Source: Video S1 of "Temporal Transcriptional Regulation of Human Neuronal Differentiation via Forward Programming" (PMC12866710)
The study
The authors compare two ways of turning human pluripotent stem cells (hPSCs) into neurons in culture: forced expression of three proneuronal transcription factors, NEUROG1, NEUROG2 and NEUROD1 (together "3N_TF"), and stepwise differentiation by dual-SMAD inhibition. They ask what controls the timing of differentiation.

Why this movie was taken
It follows living hPSCs after 3N_TF overexpression, to accompany the description of cell morphology during early differentiation. Cells were imaged for about 50 h on a Nanolive 3D Cell Explorer-fluo, a microscope that maps refractive index without labels; no fluorescent marker is mentioned, so grey levels should reflect optical density. Single panel. The printed clock runs from 04:02 to 49:44, read as hours:minutes; whether zero is the start of 3N_TF expression is not stated, nor whether the factors came from mRNA transfection or a doxycycline-inducible line. Distinct frames are roughly 8 min apart (calculated). Scale bar 20 µm.

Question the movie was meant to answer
What happens to the shape, contacts and movement of the cells during about the first two days of 3N_TF expression?

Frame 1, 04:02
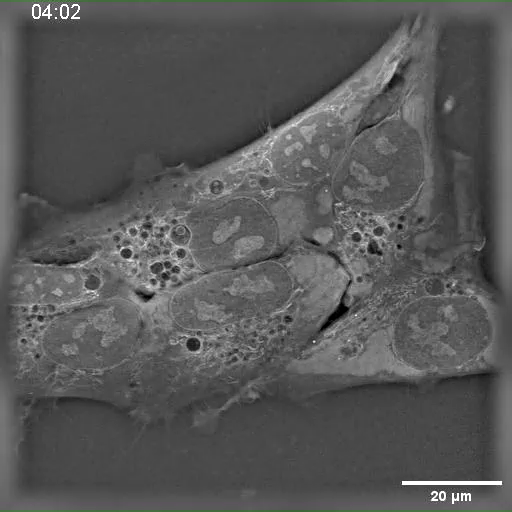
These are human pluripotent stem cells, which normally grow as tight epithelial colonies, held together by E-cadherin junctions and cortical actomyosin, and keep dividing under the pluripotency network. NEUROG1, NEUROG2 and NEUROD1 are proneural bHLH factors: in other work they bind E-box DNA, switch on neuronal genes and push cells out of the cycle. The movie asks how soon that program reaches adhesion, cytoskeleton and motility.

At 04:02 the cells still look undifferentiated: a small, flat, cohesive island of about seven interphase cells, with no neurite. Contrast here is refractive index. Large oval nuclei, up to roughly 24 µm long, hold several big, irregular, dense nucleoli, consistent with the heavy ribosome production of growing cells. Thread-like organelles, probably mitochondria, spread around the nuclei. Clusters of round, low-index vesicles crowd beside several nuclei; lipid droplets would be optically dense, so these are more likely fluid-filled endosomes, lysosomes or macropinosomes, perhaps reflecting culture stress or delivery of the factors.

The island's smooth, inward-curving free edges suggest contractile tension between anchored corners, while fine protrusions or retraction fibres mark its margin. Neighbours press closely together, but a few slits separate them, so contact is already incomplete. Whether 3N_TF caused those gaps cannot be judged from one frame.

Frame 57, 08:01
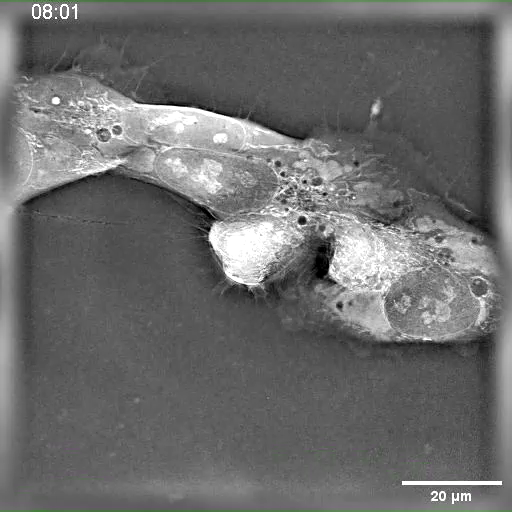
The cells rework their contacts while staying together, and then one of them probably enters mitosis. Until about 07:36 they slide past one another as the slits between them open, close and move, so junctions are being remade rather than simply lost, while ruffles and spikes come and go at the margin. By 07:53 the lower cell has pulled in and turned dense, opening a wide cleft along its neighbours. Its nuclear outline, still traceable at 07:28, and its nucleoli are no longer clear; nuclear-envelope breakdown with mitotic contraction of the actomyosin cortex would do both.

At 08:01 two rounded, very dense bodies, each roughly 15 µm across, lie side by side under a narrowed strand of cells, one fringed by probable retraction fibres. They are probably sisters, although contracting, stressed cells could look similar and no chromosomes are resolved. The island was still broadly spread at 07:53, and the view and contrast change in the same nominal 8-minute step. Rounding, division and narrowing of the whole group are unlikely to fit into it, so time was probably skipped and I would not read a sudden collapse of the island.

Neighbours keep large nucleoli and no cell shows a neurite. Without a control, none of this can be assigned to 3N_TF.

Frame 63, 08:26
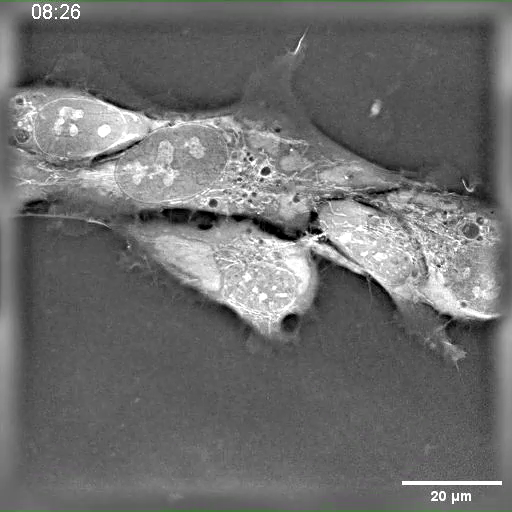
The two dense, rounded cells re-spread as sisters do after division, which makes the stressed-cell alternative unlikely. Over 25 minutes both flatten and lose optical density, the left one first stretching into a column anchored at its base, then broadening by 08:18. Rebuilt adhesions and relaxing cortical tension would do this. Each now shows a nucleus with many small, scattered nucleoli. The left one's is about 15 µm long, against about 22 µm in the neighbour, whose nucleoli are few and large. Small nuclei with many nucleoli fit early G1, when nucleoli re-form at several rDNA sites before fusing. Thin strands still join the pair, but I cannot identify a midbody, and mitosis itself was not resolved.

If so, the proneural factors had not yet stopped this cell from dividing. A widening cleft separates the left sister from the cell above, while neighbours extend and withdraw broad, probably actin-driven lamellae within minutes. These are not neurites.

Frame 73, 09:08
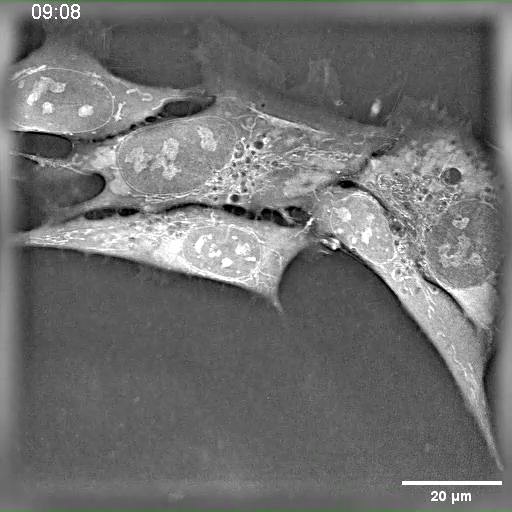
The likely sisters are now polarising away from each other as they finish spreading, so each changes from a compact body into a long spindle. The right one advances quickly until about 08:51, its tip reaching some 20 µm beyond its 08:26 position (about 0.8 µm/min), then slows and narrows to a point. The left one stretches the opposite way, with thread-like organelles, probably mitochondria, lined up along its axis, perhaps on microtubules. Protrusion at the far ends with retained contact between them would give this shape. These broad, tapering extensions resemble those of migrating cells and are not yet convincing neurites.

The sisters' nucleoli are now fewer, larger and denser, supporting the early-G1 reading. A bright, beaded strand still joins them, possibly a remnant of the division bridge.

Contacts elsewhere loosen unevenly: smooth-edged gaps open around the central cell, but short bridges span the clefts, probably where junctions hold under tension. Broad lamellae at the upper margin retract and re-form, so motility remains dynamic. A role for 3N_TF remains unproven.

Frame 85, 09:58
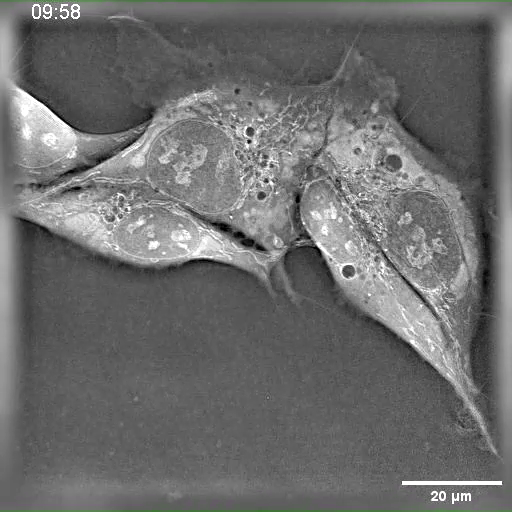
The group tightens again, so contacts at this stage are reversible rather than being steadily lost. The clefts around the central cell's left end have largely closed by 09:41, while this cell also pushes between the sisters, leaving only narrow slits and strands there. Its nucleus changes from about 24 × 16 µm to nearly round, about 19 µm across, mostly after 09:41. Lower tension along the cell's long axis as it shortens and spreads upward would explain this.

The left sister glides away from its partner, its nucleus moving about 13 µm and leaving a short, forked trailing end. Its nucleoli look fewer and larger, still consistent with G1. The right sister's tip no longer advances; instead its flank ruffles and broadens by 09:33, then narrows again. A 3 µm low-index vesicle appears beside its nucleus at 09:24 and persists, possibly a macropinosome, though its uptake was not seen.

The upper-left cell contracts and turns dense, partly re-spreads, then condenses again. These are migratory shape cycles; no stable neurite has formed.

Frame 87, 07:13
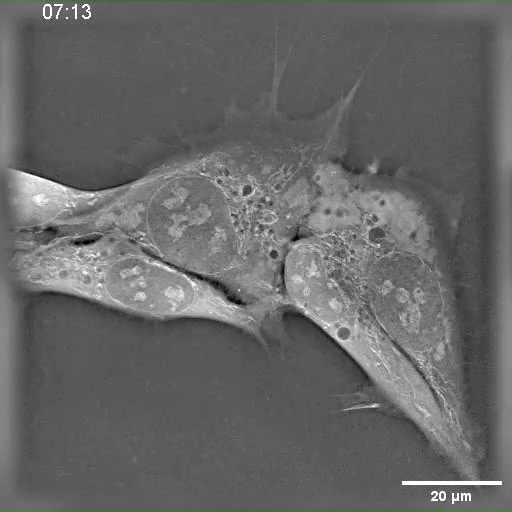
The printed clock falls from 09:58 to 07:13, yet this scene must follow 09:58: the sisters are already separated and the right one carries the vesicle first seen at 09:24. The true interval is therefore unknown, though shapes have changed so little that it was probably short.

The group keeps compacting. The upper-left cell and central cell close the cleft between them and share one smooth, concave free edge, suggesting a rejoined contact under tension. The right-hand cells' nuclei sit 2–4 µm closer to the central one. All nuclei also shift together by about 11 µm, but a particle fixed to the dish shifts by the same amount, so the view was recentred and this is not migration.

The broad upper lamella withdraws, leaving tapering points and fine fibres, probably retraction fibres. The right sister's tip shortens by some 6–9 µm and blunts, while a short spike appears on its flank. The left sister's vesicle cluster gives way to scattered vesicles. Such reversible extensions still argue against committed neurites.

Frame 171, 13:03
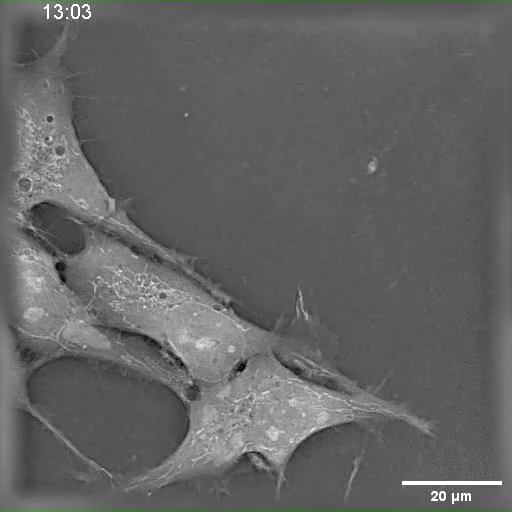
The cells now migrate as a chain, and the one in the middle stops to divide. A particle that stays put while they pass shows that this movement is real. The central cell's nucleus travels about 30 µm by 10:08, the leading cells exit the field, and a follower, probably one of the left-hand cells, pushes in behind while contacts repeatedly open and re-form. Traction at the front and adhesion between neighbours would sustain this.

From 11:23 the central cell's nuclear outline fades, and by 11:40 it is a dense oval fringed with retraction fibres. By 12:13 only a small dense body is left in its place, joined by a strand to a second one at the field edge, and by 12:38 it re-spreads. Mitosis and cytokinesis over roughly half an hour fit best, although chromosomes are not resolved and the sister leaves view. The proneural factors had therefore probably not arrested this cell. At 13:03 the daughter is flat, with pointed, anchored corners and several nucleoli.

As the dividing cell rounds, the follower shows a slender process beside it from 11:40, about 35 µm long, with thread-like organelles along its axis; one persists on the same path at 13:03. This is the best neurite candidate so far, though a migratory leading process remains possible. Smooth oval gaps show adhesion narrowing to tense strands.

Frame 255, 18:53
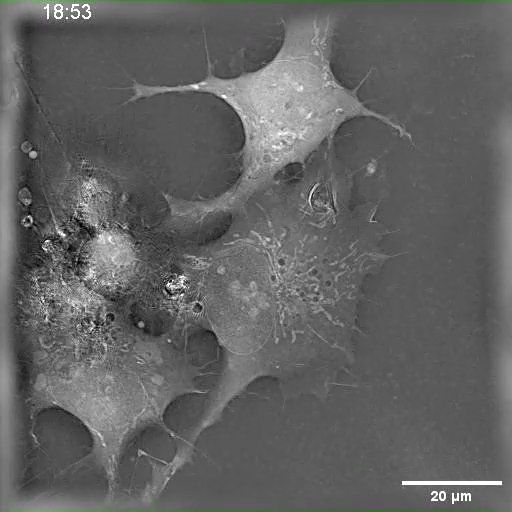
The slender process I called the best neurite candidate was transient: the follower, now the central cell, resorbs it while spreading, so a migratory leading process now fits better. It tapers from this cell at 14:01, thickens at its base by 15:00 and is replaced by a broad, probably actin-driven lamella by 16:56. Meanwhile the nucleus shifts behind the mitochondria-like network, which fans toward the new free edge, so the cell appears to have repolarised. A fixed particle confirms real movement.

A different morphology arrives from above after 15:58. This denser, more compact cell changes from elongated to multipolar, with tapering 13–18 µm processes ending in fine spikes, and one arm contacts the flat cell by 17:46. These could be early neurites, but the curved edges between anchored tips also suggest contraction, and the arms are still remodelling.

Another division probably takes place among the left-hand cells. A spindle-shaped cell pulls in after 18:11, is a dense, fibre-fringed sphere by 18:28, and at 18:53 two dense bodies about 10 µm or less across lie there, as cytokinesis would leave them; no chromosomes are resolved. Highly refractile, vesicle-like material over these cells, present from about 14:35, may be remains of dying cells, though no death was seen.

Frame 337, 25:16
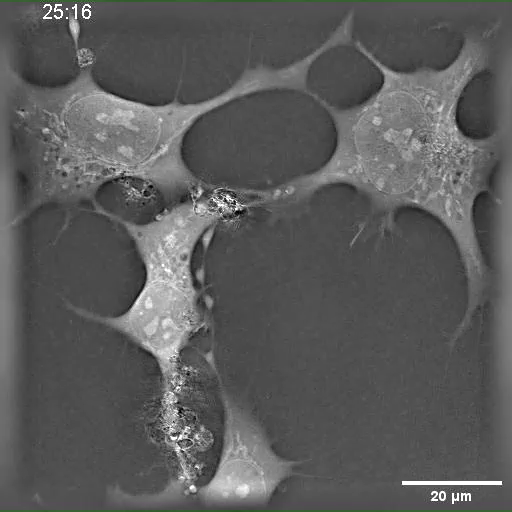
The cells open into a network held by narrow bridges, and they keep dividing while they do so. The two dense bodies of 18:53 part by 19:01 and re-spread by 19:18; one becomes the compact cell whose nucleus and nucleoli are clear at 20:04. The large lower-left cell then loses its nuclear outline by 22:13, rounds into a sphere by 22:30, and gives two dense bodies by 23:00. One of these spreads against the earlier daughter by 23:33. Chromosomes are not resolved, but rounding followed by paired, re-spreading cells makes mitosis the likely reading.

Neuron-like outlines prove reversible. The dense, multipolar cell that came from above has flattened into a broad cell by 23:00. Its right-hand neighbour does the opposite and returns: it withdraws its lamella after 20:04, is compact with several tapering arms by 22:05, and has spread again by 23:58. Changing actomyosin tension and adhesion would allow this without neuronal commitment.

By 24:26 the younger daughter is probably the compact cell near the bridge, while the earlier one moves away, trailing a beaded strand about 30 µm long at 25:16. Beading and the retreating body suggest a tether more than a growing neurite. Vesicle-filled refractile clumps stay below the compact cell. The larger nuclei still hold large nucleoli.

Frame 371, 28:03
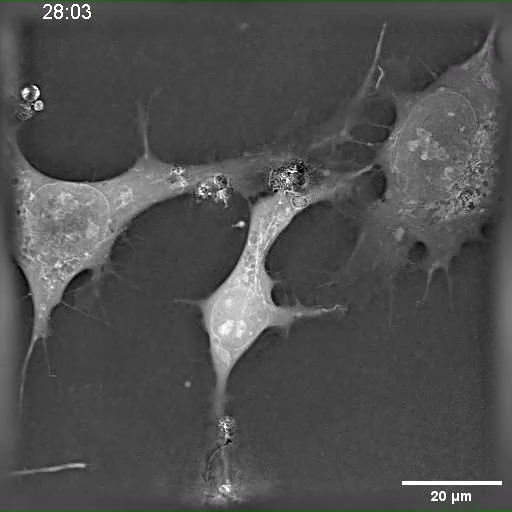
The compact cell, probably the younger daughter of the 23:00 pair, now settles on one axis and keeps it, the first lasting polarity in this movie. From 26:06 it holds a process arching up to the bridge between its neighbours, about 35 µm long at 28:03. Thread-like organelles, probably mitochondria on microtubules, fill this arm, with the small nucleus (about 12 µm) behind. Its side arms instead come and go within about an hour, including the 14 µm spiky one now present. Two hours of persistence suits an early neurite, but a migratory leading process would look the same.

The beaded strand behaves as a tether: it stays beside the compact cell after the lower cell leaves, just after 25:49, and is gone by 26:56.

The flat neighbours pull apart, their nuclei separating from about 56 to 75 µm, while their bridges thin to threads. The left cell's lower arm reaches toward the compact cell's tail at 26:56, then retracts, so contacts remain exploratory. The flat cells keep large nuclei and nucleoli, so the cells are responding unevenly.

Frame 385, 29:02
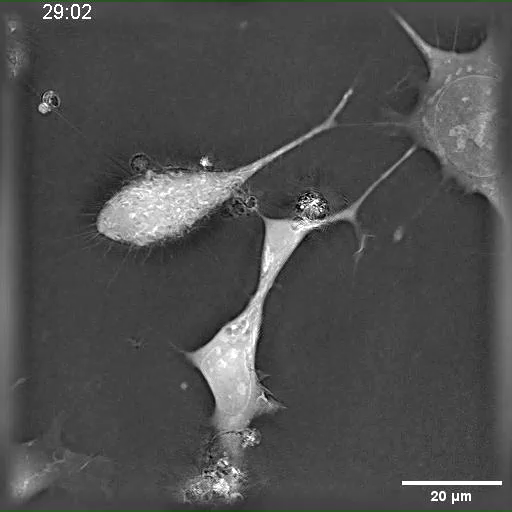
The left flat cell, probably the one that earlier looked dense and multipolar, now rounds up within about 35 minutes, most likely entering mitosis. At 28:28 it is still broad, with a clear nucleus; by 28:45 the nuclear outline and nucleoli are gone while the body is still spread, and its edges pull inward, leaving fine retraction fibres. By 29:02 it is a dense body roughly 30 µm long. Loss of the nuclear outline followed by rounding is the order seen before the pair of 23:00. It keeps one long, thin arm, forked and threaded to the right-hand cell, so rounding is incomplete; in other work, strongly elongated cells can keep protrusions through mitosis (PMC7619237). No chromosomes, blebs or daughters are visible, so contraction or death is not excluded.

The compact cell's nucleus moves about 11 µm toward its tail, past a fixed particle, stretching the persistent arm behind it. This weakens my leading-process reading; the arm could be a trailing process or an early neurite. Its side contacts with both neighbours, made by 28:12, are lost by 28:45, so they remain exploratory.

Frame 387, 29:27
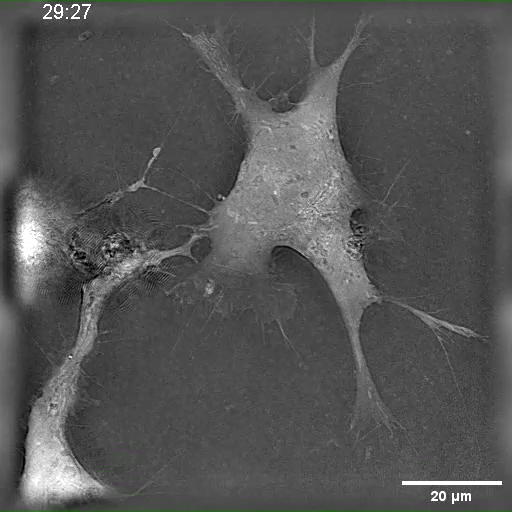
The right-hand flat cell responds to its neighbours' withdrawal by spreading, probably through actin-driven protrusion, while keeping several anchored arms. Common displacement of the cells and a fixed particle shows that the field was recentred by about 40 µm. Against that particle, some 14 µm from the cell's edge at 29:02, a thin, spiky lamella now reaches it. The cell's nuclear outline is no longer distinct, but a focal plane nearer the substrate could explain this, so I would not infer division.

The compact cell's body draws several micrometres farther from its anchored corner, lengthening the shaft between them from about 20 to 27 µm. Fine spikes now line the shaft, either filopodia or retraction fibres. Its forked tip still contacts the flat cell, so the trailing-process reading gains support without excluding an early neurite.

The left cell is now a very dense mass cut off by the field edge, and its arm is thinner and beaded. Continued rounding is likely, but mitosis, contraction and death remain unresolved.

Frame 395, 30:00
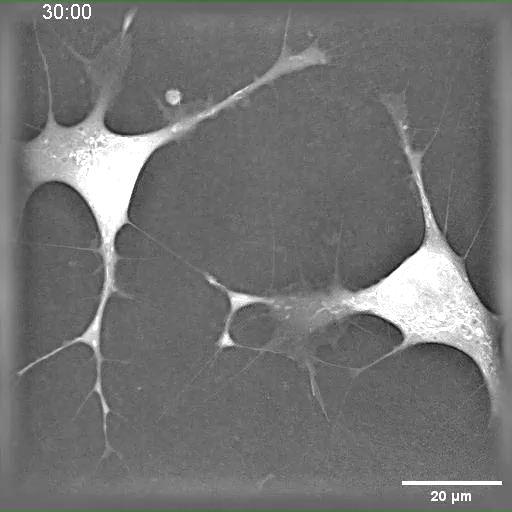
Up to 29:52 the right-hand flat cell keeps remodelling its edge within minutes: long arms narrow and new ones appear by 29:35, then broad, probably actin-driven lobes replace several of them. Its large interphase nucleus, about 20 µm across, is clear again at 29:35, which supports the focal-plane explanation over mitosis. The left neighbour's arm breaks into beads, as thin membrane tubes can when they lose their cytoskeleton or tension. The compact cell's link thins to a taut thread, so it behaves more like a stretched tether than a growing neurite.

At 30:00 the cells, debris and contrast all change in one 8-minute step, so this is probably another field or clip. These cells have dense, compact bodies and slender processes about 30–43 µm long, some branched, spiky or flared like growth cones. They are stronger neurite candidates, but their outgrowth was not seen: making the longest in that interval would need roughly 5 µm/min, implausibly fast for neurite growth.

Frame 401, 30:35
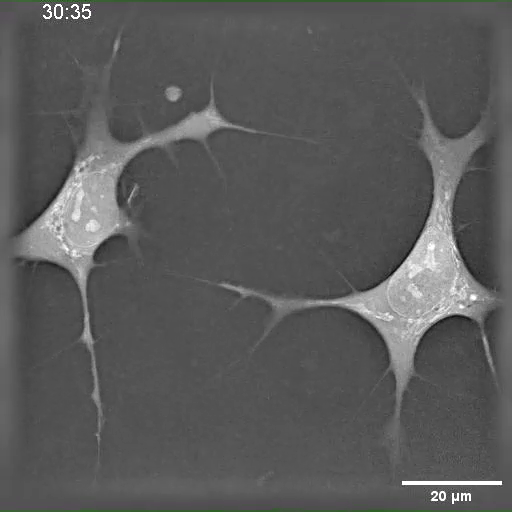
These cells are reshaping their arms within minutes, so the processes I called stronger neurite candidates are not yet stable. The left cell's upper arm shortens, partly re-extends by 30:27, then loses roughly 17 µm of its flared tip by 30:35, leaving a thin thread. In that last step its nucleus rounds somewhat and moves about 8 µm toward the descending process, while a nearby particle stays put. The descending process persists but loses its main side branch. This resembles nuclear translocation toward a leading process, as in migrating neurons, though release of one anchored arm could also let the body recoil.

The right cell condenses pale lamellae into tapering arms; a downward process about 20 µm long emerges from a spiky margin after 30:27, probably by filling or narrowing existing protrusions. The thread linking the cells, which slid along the left one, no longer visibly spans the gap.

Both keep large interphase nuclei with prominent nucleoli. I overread their high density at 30:00: the particle dims too, so display contrast contributed.

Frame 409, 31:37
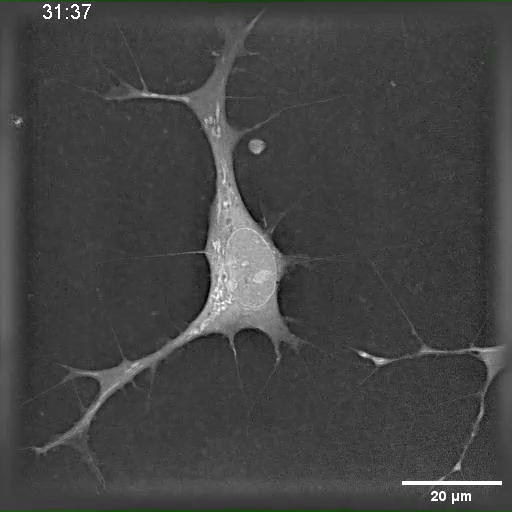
The left cell consolidates many arms into a long bipolar form, closer to a young neuron or a migrating precursor than before. By 30:52 its upper-right arm collapses toward the body, its descending process shortens but thickens into a flared end, and a broad lamella spreads above. By 31:37 two thick, branched processes span about 100 µm tip to tip, with thread-like organelles, probably mitochondria on microtubules, aligned along the axis. Against the same particle, the lower tip lies about 25 µm from its 30:52 position, a plausible rate for protrusion, while fine, probably filopodial spikes line the edges.

The nucleus first backs away from the descending process, then shifts about 15 µm sideways, which weakens my nuclear-translocation reading of 30:35. Its nucleoli look smaller, but rotation or focus could explain that.

The right cell's nucleus travels about 14 µm in 17 minutes, and its body then leaves view. Its remaining thin, beaded arms are probably trailing processes, so neurite-like shape alone still does not establish neuronal identity.

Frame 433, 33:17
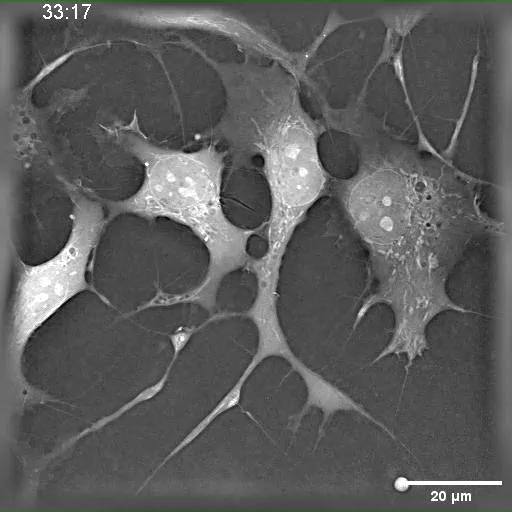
The cell rebuilds its polarity more than once in under 90 minutes, so the bipolar form I described at 31:37 was a transient state. Against the fixed particle, its nucleus travels about 18 µm toward the upper arms between 31:53 and 32:27, narrowing to roughly 8 × 18 µm, probably squeezed by the slender cell body. By 32:43 a broad, probably actin-driven lamella spreads at the opposite end, with the mitochondria-like network gathered on that side of the nucleus. The nucleus then moves back about 17 µm in 17 minutes and rounds up, leaving a multipolar cell. Pulling by microtubule motors or actomyosin could do this, as in migrating neurons, but the reversal suggests exploration. Large nucleoli return, so focus or rotation explains their smaller look earlier. The departed neighbour's arms shrink away, consistent with trailing processes.

At 33:17 the particle and all surroundings are replaced, so this is almost certainly another field. Here compact and flat cells share a bridged network, and two tapering processes reach about 38 µm with local swellings; their growth was not seen.

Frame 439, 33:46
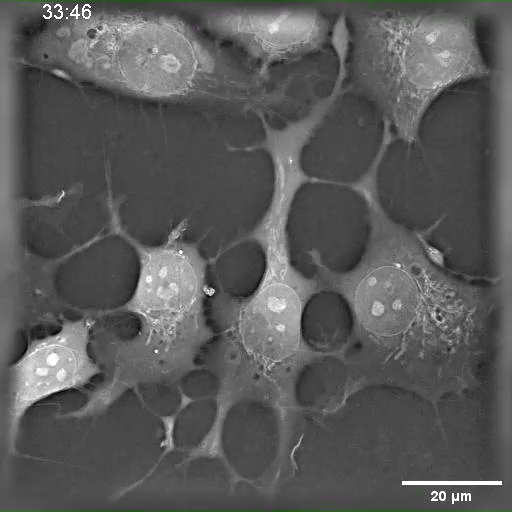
The central cell now moves its nucleus into a newly spread front, by the protrude-then-pull cycle seen in the cell at 32:27–32:43. By 33:25 its forked lower process is filling in with a thin, probably actin-driven lamella, and the right branch is largely absorbed by 33:33. The nucleus follows, narrowing and then rounding as it reaches the wider part. Measured against a small contact node between the cells, it travels about 13 µm in 29 minutes, mostly after 33:33, and leaves a thick trailing process above it. The node and neighbours drop about 19 µm together in the last step, so the field was recentred and I subtracted that.

Of the two tapering processes I listed at 33:17, this cell's shortens, while the other passes out of view, so its fate is unknown.

Neighbours also exchange lobes: the right cell withdraws its lower lobe by 33:25, then spreads a broad lamella. Large interphase nucleoli persist, and contacts survive as bridges. This is still exploratory motility, not stable neurite growth.

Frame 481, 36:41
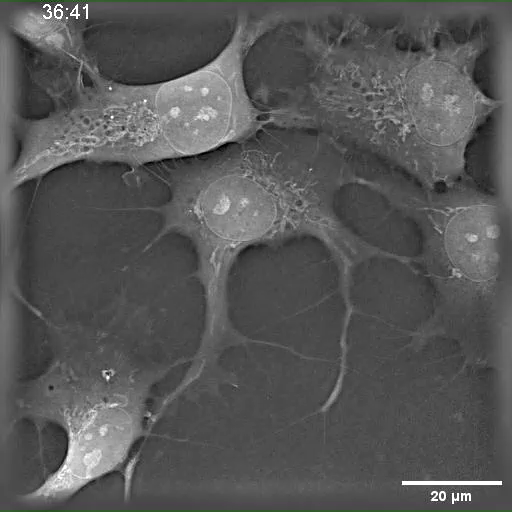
The central cell reverses direction, so the thick process I called trailing at 33:46 becomes part of a new front. It broadens by 34:11 and is then remodelled into an arm at 34:44. By 35:42 the mitochondria-like network has gathered on that side of the nucleus, and the body advances that way, its nucleus separating from the left cell's from about 22 to 54 µm. Adhesions behind probably release slowly: one rear process reaches roughly 50 µm at 36:41, drawn out along earlier anchor points rather than clearly grown from its tip. The second is about 35 µm long at 36:41 but has no simple growth phase: a thin arm already about 25 µm long at 35:09 is shorter at 35:17, reaches out again by 35:26 and forks or turns by 35:42. Such quick cycles of extension and withdrawal fit an exploratory migratory arm at least as well as a neurite. A long sideways arm is lost after 36:07.

A cell entering from above sends a branched process ahead of its nucleus, meets the central cell by 36:07, then swings its organelles sideways, perhaps contact-induced repolarisation. The left cell meanwhile spreads a thin, probably actin-driven lamella. Nucleoli remain large, and no lasting neurite is established.

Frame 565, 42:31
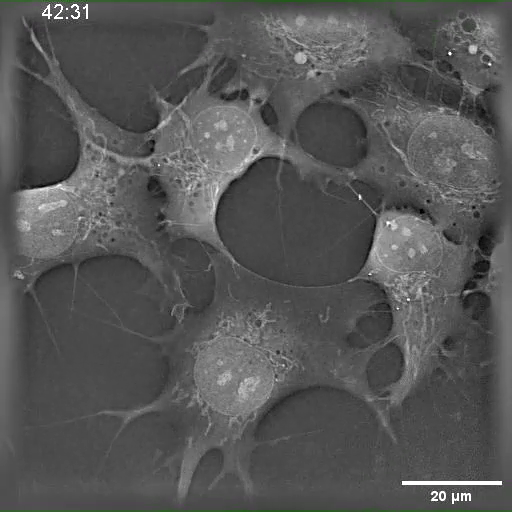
Cell division continues after some 40 h on the clock, so the proneural factors had not yet taken every cell out of the cycle. The upper-left cell loses its nuclear outline and turns dense by 40:09, and by 40:34 it is an oval moored by a long, thin fibre. It elongates at 40:51 and has split into two bodies by 40:59, about 50 minutes after it turned dense. By 41:07 both re-spread, the left one running out along the mother's fibre into a spindle about 40 µm long within 8 minutes. That neuron-like shape therefore comes from inherited anchorage, not slow outgrowth. The sisters' nuclei separate to about 43 µm by 42:31; both are small, 12–13 µm against 16–18 µm in neighbours, with several nucleoli. A taut thread carrying a bright bead runs from one toward the other, possibly a midbody remnant. Chromosomes were not resolved, but the sequence leaves little doubt.

The central cell's 35 µm process is gone by 38:37, so it was exploratory. By 39:36 the cell has built one thick, organelle-filled arm about 50 µm long, then converts it into a broad, probably actin-driven lamella with shorter arms. Its mitochondria-like network later lies mainly on the opposite side, again suggesting repolarisation.

